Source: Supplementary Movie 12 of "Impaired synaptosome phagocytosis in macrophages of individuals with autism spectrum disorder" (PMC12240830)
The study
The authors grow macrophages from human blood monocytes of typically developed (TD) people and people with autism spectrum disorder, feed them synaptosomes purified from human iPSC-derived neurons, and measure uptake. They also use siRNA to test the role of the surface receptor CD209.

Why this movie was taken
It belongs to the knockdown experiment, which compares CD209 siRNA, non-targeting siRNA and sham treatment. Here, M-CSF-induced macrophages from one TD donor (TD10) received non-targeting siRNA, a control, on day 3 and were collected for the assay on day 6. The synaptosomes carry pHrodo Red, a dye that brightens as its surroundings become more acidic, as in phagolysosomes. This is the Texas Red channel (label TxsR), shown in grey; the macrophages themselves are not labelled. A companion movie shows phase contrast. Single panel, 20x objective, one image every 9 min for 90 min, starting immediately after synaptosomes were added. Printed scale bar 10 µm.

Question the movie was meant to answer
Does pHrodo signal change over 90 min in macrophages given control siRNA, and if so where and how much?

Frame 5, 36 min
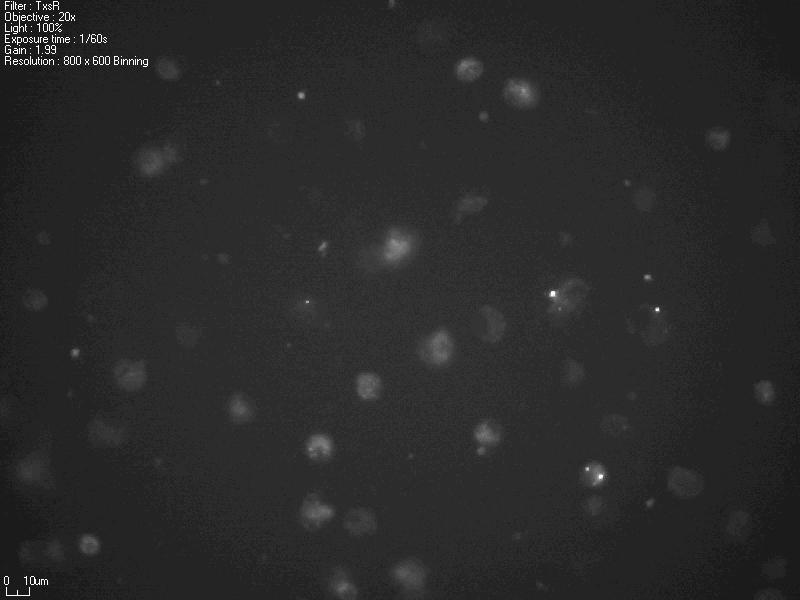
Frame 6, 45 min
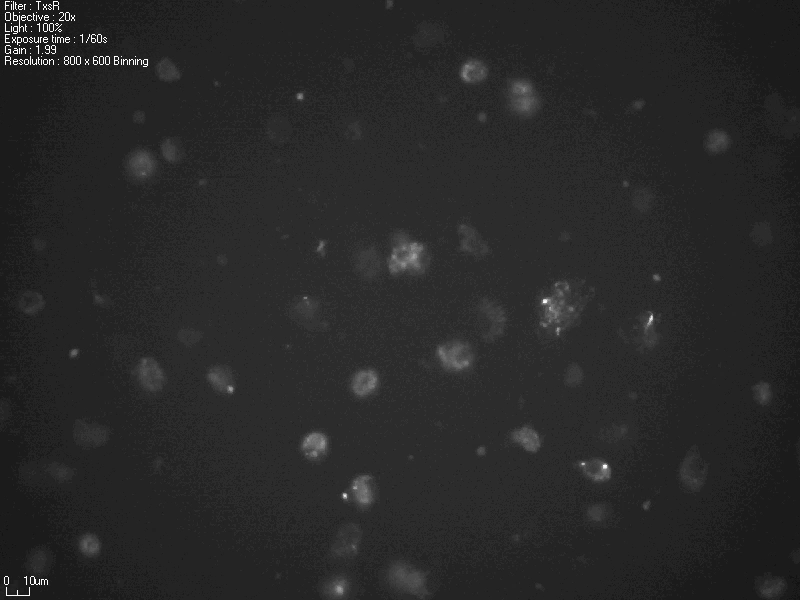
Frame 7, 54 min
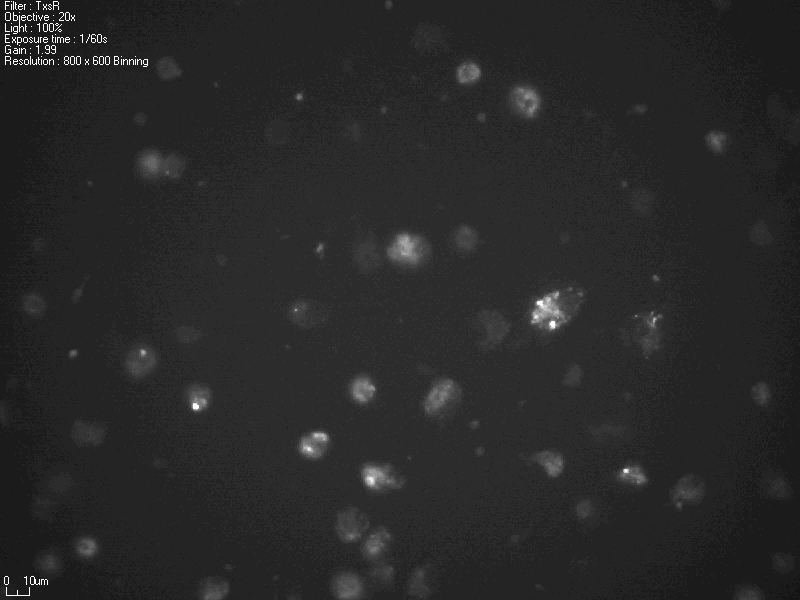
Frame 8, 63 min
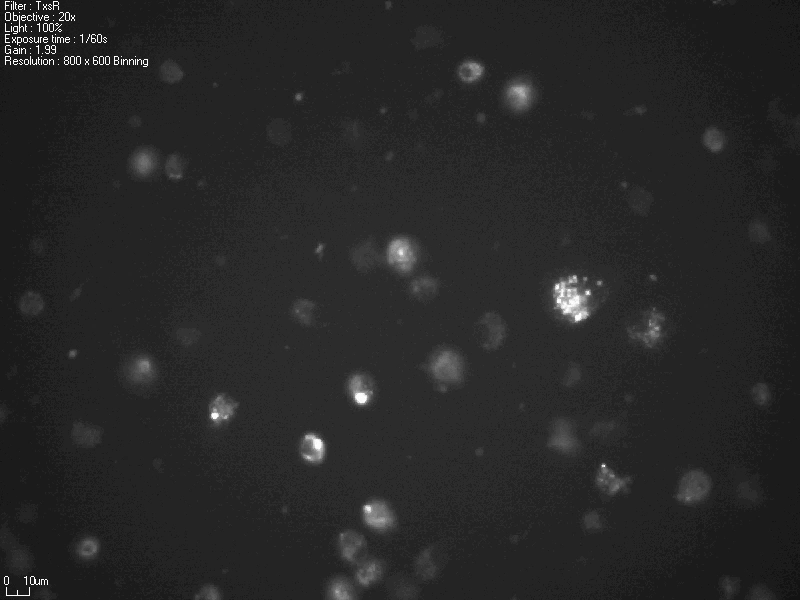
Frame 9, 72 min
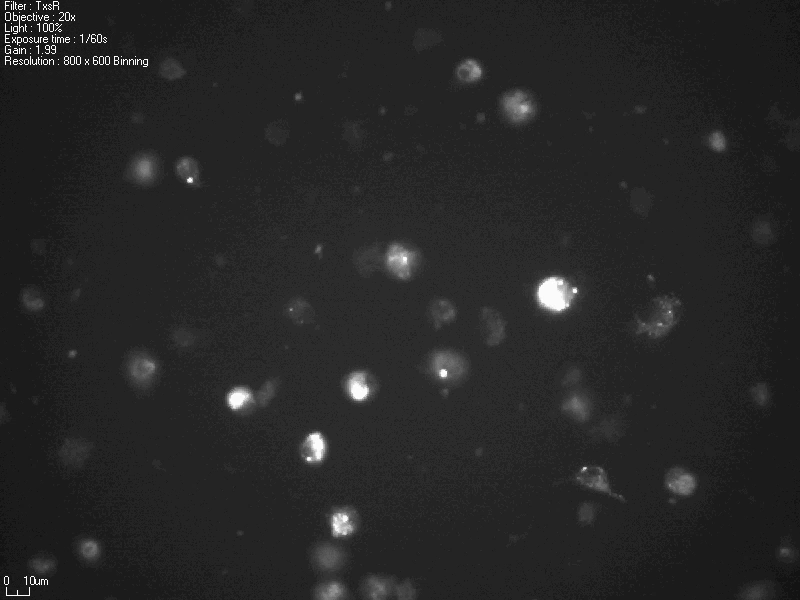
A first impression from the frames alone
Recurring order: one bright focus appears first, then signal rises across the cell about 9-36 min later. Frames show: the large cell has one dominant spot at 36 min, many puncta at 45 min and saturation at 72 min. The left-of-centre cell has a marginal spot at 45-54 min and is a dense mass at 72 min. The round cell has one intense spot at 63 min and is nearly filled by 81 min. The upper-left cell has a spot at 72 min and glows broadly at 90 min. The diffuse cell has a spot at 72 min and a broader patch by 90 min. Onsets are staggered although all cells met cargo together. Inference: a first large phagosome may fragment and seed smaller phagolysosomes, or first engulfment or acidification may prime the cell for faster uptake. The lower-right cell had an early spot and never filled, so the order is not obligatory. The cells were selected by eye, and glare around saturated spots can mimic filling.

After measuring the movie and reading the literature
Bright spot precedes filling in some macrophages
In 5 of 16 human macrophages that became bright while eating acid-sensing synapse fragments, a strong bright spot appeared in an earlier frame, but faint glow usually came before it, and why spots and filling go together was not tested.

The movie shows human macrophages fed synaptosomes carrying a dye that brightens in acid. The first reader saw one bright spot appear, then brightening across the cell, and proposed that the first phagosome seeds others or primes the cell.

The causal tests come first because they are missing. Separating priming from plain differences between cells needs a second-coloured cargo, faster unsaturated imaging or a block after the first spot. None can be done on these movies.

What is seen: all six named cells show a spot before they become very bright, but all six already glow. The round and diffuse cells roughly doubled before their dominant spot. Among 16 cells that became bright, 5 had a strong spot in an earlier frame and 11 did not; over four movies it was 16 of 72. The lower-right cell had a spot from 18 min and never filled. These counts depend on threshold and the 9-min interval.

The spot is unlikely to supply the later glow. In the large cell it holds about 5,000 units while the cell gains at least 163,000, and new puncta appear while it persists. Dye brightening makes this an argument, not strict accounting. Glare is too short-ranged. Saturation hides late structure, and the large cell rounds up just when it becomes a white disc.

Does a spot predict filling? Often, yes. Cells with a first strong spot rose more than matched cells (pooled n=46), even when prior growth was matched (n=40). A synthetic no-causation population usually gave less. This counts against my reading. Yet the result varies with threshold and movie, and in this movie it was absent before hand-picked cells were added. Within 50 cells, growth was no faster after the spot than before, and whole-cell glow predicted later spot growth as well as the reverse. I favour busier cells showing both, at about 70%; priming remains possible.

The sequence was seen in sham cells and another donor. In one CD209-knockdown field, cells filled from diffuse or edge glow, with no earlier strong spot in 13 bright cells. Weaker spots there still predicted growth, so no CD209 link is claimed.

The source paper's opened figures and passages give only a 90-to-0 min ratio and say endocytosis and phagocytosis could not be separated. The nearest opened paper uses the same kind of cargo in mouse microglia. A first meal priming a macrophage is known in flies. What is left is a modest count, without a demonstrated mechanism.

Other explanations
1. First engulfment or acidification primes the cell: about 14%. For: the matched excess, including after matching prior growth. Against: no within-cell acceleration (n=50), coupling both ways, 56 of 72 bright cells without an earlier strong focus, and the lower-right plateau. Untested: no manipulation or second cargo.
2. First phagosome fragments and supplies most of the filling: about 3%. Against: in 2 of 2 cells budgeted, gain far exceeds spot signal (large 5.1k versus at least 163k; left 2.5k versus at least 105k); new puncta appear while the spot persists. Dye brightening with acidity or dequenching means this is not strict mass accounting; minor shedding is not excluded.
3. Glare or saturation as sole cause: about 2%. Against: resolved puncta before saturation, short halo. Saturation does make the end state featureless.
4. Remaining about 11%: mainly measurement, that is selection by eye, thresholding of correlated signals, cell rounding and focus. Rounding is seen in 1 cell, the large one; other named cells stay roundish, so it does not explain them.

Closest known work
Nearest opened: PMC12274743 (passages), pHrodo-labelled synaptosomes fed to mouse microglia. Same cargo type and dye; it notes that signal mixes engulfment and degradation and that attached synaptosomes must be washed off. Differs: mouse microglia; the passages read give no spot-then-fill order. What remains here is only a per-cell count of that order in human macrophages.
PMC4912690 (passages): corpse engulfment primes Drosophila macrophages through calcium, JNK and Draper. Same idea of a first meal changing the cell; differs in organism, cargo and outcome.
PMC5012892 (opened, keyword search found nothing; abstract): real-time pHrodo bioparticle uptake by macrophages.
PMC10023159 (not opened, abstract): a large engulfed vesicle breaks into smaller ones in C. elegans; precedent for fragmentation.

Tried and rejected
Glare, drift, spliced frames and fragmentation as main causes.
Matched test, all outcomes: main movie without hand tracks, threshold 12, n=12, p=0.91; threshold 20, n=9, p=0.36 (that run then stopped with incomplete output). With hand tracks, 18-min excess: threshold 15, 0.06, p=0.36; 20, 0.11, p=0.19; 30, 0.25, p=0.001; 40, 0.38, p=0.014. Sham: not significant at 18 min at any threshold from 15 to 40 (p=0.07-0.40), but significant at 9 min for thresholds 30 and 40, and at threshold 12 in a check (p=0.011). TD19: significant at 15, 20 and 30, not at 40. Knockdown: significant at 15 and 20, not at 30 or 40. No correction for multiple tests.
Comparison of the rate after the focus with the step into it: zero or slight deceleration.
My first version said the synthetic control explained much of the excess; its median (0.03) does not, and this is corrected. I also withdrew a suggested CD209 link.
Automatic linking lost fast cells; debris tracks were removed by requiring off-focus signal.

